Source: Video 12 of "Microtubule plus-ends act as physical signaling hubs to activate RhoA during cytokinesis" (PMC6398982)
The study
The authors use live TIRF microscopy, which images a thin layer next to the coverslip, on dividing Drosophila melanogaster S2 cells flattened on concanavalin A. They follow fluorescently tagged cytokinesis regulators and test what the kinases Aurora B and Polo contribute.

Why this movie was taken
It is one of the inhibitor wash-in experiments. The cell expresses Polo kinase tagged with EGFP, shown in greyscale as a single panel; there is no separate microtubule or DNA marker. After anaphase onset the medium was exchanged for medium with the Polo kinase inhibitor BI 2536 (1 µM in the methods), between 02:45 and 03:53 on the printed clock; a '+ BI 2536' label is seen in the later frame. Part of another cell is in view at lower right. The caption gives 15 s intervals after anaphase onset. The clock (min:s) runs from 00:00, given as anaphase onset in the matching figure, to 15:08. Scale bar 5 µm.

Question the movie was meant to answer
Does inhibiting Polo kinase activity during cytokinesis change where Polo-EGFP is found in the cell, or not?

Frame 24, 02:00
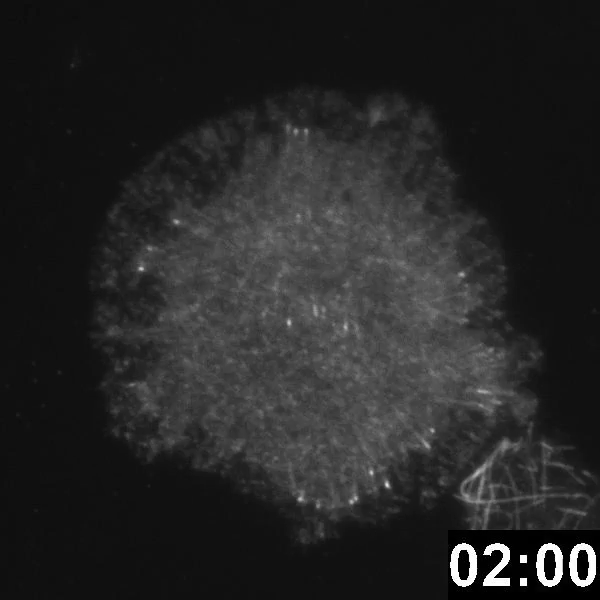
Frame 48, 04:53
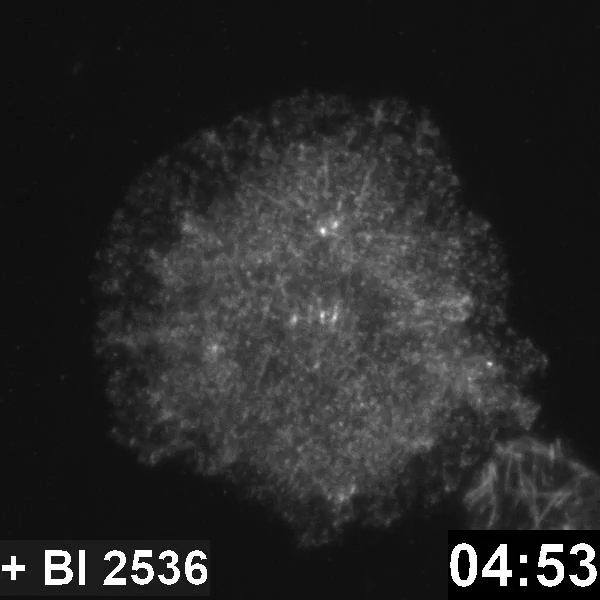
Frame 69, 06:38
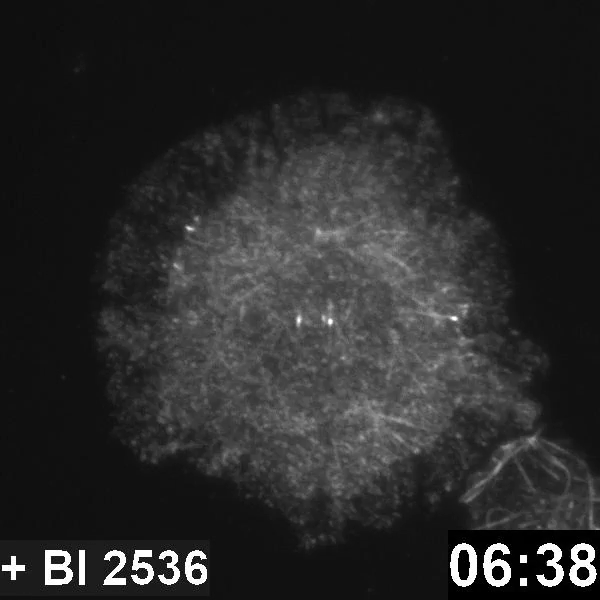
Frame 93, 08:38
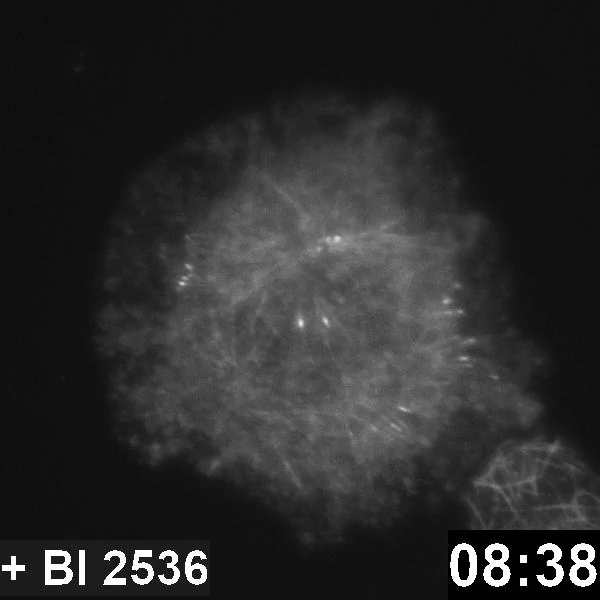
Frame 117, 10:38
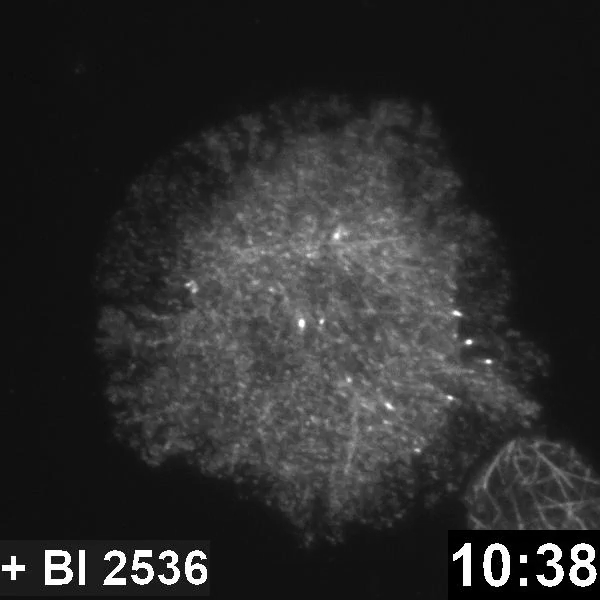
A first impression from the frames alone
The midzone row narrows with no furrow, and the last Polo spot appears to come from a bundle at the row's edge. Seen: a Polo dot is recognizable at about 01:15 at the edge of the future row, on the flank opposite the neighbour. It can be matched through 02:00, 04:23, 06:38, 08:38, 10:38 and 14:08, and drifts inward by only about 1 µm. The farther bundles merge or disappear, and one partner moves toward it until about 10:53. Two spots remain from about 06:53, and one after 11:23. Known: a closing ring normally compacts the midzone. Inference: with no ring visible here, the narrowing may be intrinsic, by lateral crosslinking or loss of overlaps. The last spot would then mark one long-lived overlap and not a central merger of all bundles. Polo inhibition could cause the failure to keep a broad row, but narrowing began around the medium exchange and this is one cell.

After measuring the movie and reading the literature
A Polo-inhibited cell's midzone dwindles to one spot
In one fly cell treated with a Polo kinase blocker, the visible row of overlap spots between the spindle halves shrank from about 4 µm to a single spot that had sat at one end from the start, without a closing furrow, but one cell seen only near the glass cannot show why.

What could not be tested comes first: there is no z-stack, tubulin channel, vehicle wash-in or second BI 2536 + Polo-EGFP cell, so cause and mechanism stay open and everything below is one cell.

Between separating chromosomes, antiparallel microtubule bundles carry Polo at their overlaps and appear as a row of dots. The first reader saw this row narrow to one dot without a furrow, and thought the last dot came from the row's edge.

The observation holds in 1 of 1 cell. The leftmost persistent dot is tracked from about 00:45 to 14:23, across the wash-in gap once two stage steps are allowed for, drifting inward 0.7-0.9 µm. The row narrows from 3.8 µm before drug to 1.25 µm at 11:00. Two spots remain from 07:08, one after 11:23. The last partner stops 1.25 µm away and fades over about two minutes while the survivor stays bright: no fusion, and no whole-field focus change. Qualifications: fainter, transient dots lie outside the tracked row; the survivor is briefly a doublet; the Polo-bright zone moves inward by about 10% although the outline is fixed.

The interpretation is partly supported. An edge survivor, not a central merger, is seen. That narrowing is intrinsic is not. For real remodelling, spots brighten as the row narrows, and summed row signal is roughly kept (6-12k) from 04:38 to 11:08. Against, it then falls to about 4k, so the end is loss or local exit from the TIRF layer.

In the untreated Polo-EGFP cell, which lacks a complete furrow, bundles also merge locally and the edge bundle also persists with small drift, but the row stays near 10 µm to 20 min. So lack of a closing furrow need not bring collapse. Blaming the drug is weak: one cell each, a much narrower starting row, right-flank drift before drug, and 2 of 2 BI 2536 cells with an MKLP1 marker keep elongated rows.

The paper uses this movie only for peripheral tips; Figure 3C circles only those, and Figures 1, 2, 4 and 3-supplement 1 do not show the narrowing. Nearest known: Pav::GFP compaction with furrow ingression in S2 cells. Plk inhibitors block the ring but spare the vertebrate midzone. What is left as new is a single-cell case of narrowing without a furrow and an edge survivor. I rate it real but modest.

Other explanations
1) Bundles leave the thin TIRF layer as the midzone tilts, rounds or lifts: 0.3 as main cause, and open for the last fade. For: narrow, dim starting row; row signal falls late; other microtubules enter view after 11:23. Against: brightening during narrowing; the right spot fades gradually over about 2 min while its neighbour 1.25 µm away keeps SNR 11-14 and does not return when sharpness recovers, so a whole-field focus change is rejected. Local lifting is not.
2) Polo inhibition causes failure to keep a broad row: 0.1. For: untreated Video 4 stays near 10 µm. Against: n=1 each with different starting rows; 2 of 2 MKLP1 rows persist in BI 2536; right-flank drift starts before drug (351 -> 345 by 02:30); Plk inhibition spares the vertebrate midzone (PMC1853238).
3) Residual contractility or a neighbouring organelle pushes bundles: 0.1. For: about 10% inward shift of the Polo-bright zone; a dark zone, possibly a daughter nucleus, right of the row. Against: that zone darkens mainly after 12 min (right-box 0.93 at 11:53, 0.85 at 13:53), after the collapse.
4) Tracking or drift artefact: under 0.03; both stage steps are accounted for.

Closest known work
Nearest, opened: PMC1894651: S2 cells, Pav::GFP compacts at the midzone as the furrow ingresses (control n=7, feo RNAi n=6). Same: midzone compaction in S2 cells. Differs: furrowing cells, no drug, no tracking of single bundles. Left as new: one cell in which narrowing happens without furrow and the last spot traces to an edge bundle.
PMC1853238 (opened): Plk inhibitors after anaphase onset block the contractile ring, spare midzone and MKLP1. Differs: vertebrate cells, Plk1 lost from midzone, no row width in passages read.
PMC8500333 (opened): central-spindle compaction in human cells measured along the spindle axis, not across bundles, with furrow.
PMC13081819 (opened): mammalian midzone bundles coupled across the short axis up to 4 µm; possible mechanism, not this observation.
PMC2680336 (opened): Plk1 inhibition blocks Ect2, RhoA and furrow; no row width in passages read.
PMC6616649 (not opened; abstract): PRC1/KIF4A bundles self-organise in vitro.

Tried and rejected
First kymograph used rows below the midzone and missed it; redone with rows 302-335. Noise-scaled peak counts in Video 4 failed because bright bundles inflated the noise; replaced by an absolute threshold on 5-point medians. The 12.5 and 13.75 min spans in a check include a separate object at x 275-281 and are not used. Neighbour-cell sharpness in a check is invalid because the box included the clock; redone in a check. Drift rejected. Whole-field focus change as cause of the last fade rejected. Merger of all spots into the survivor rejected: last partner fades 1.25 µm away. Two more literature searches found no edge-bundle report.

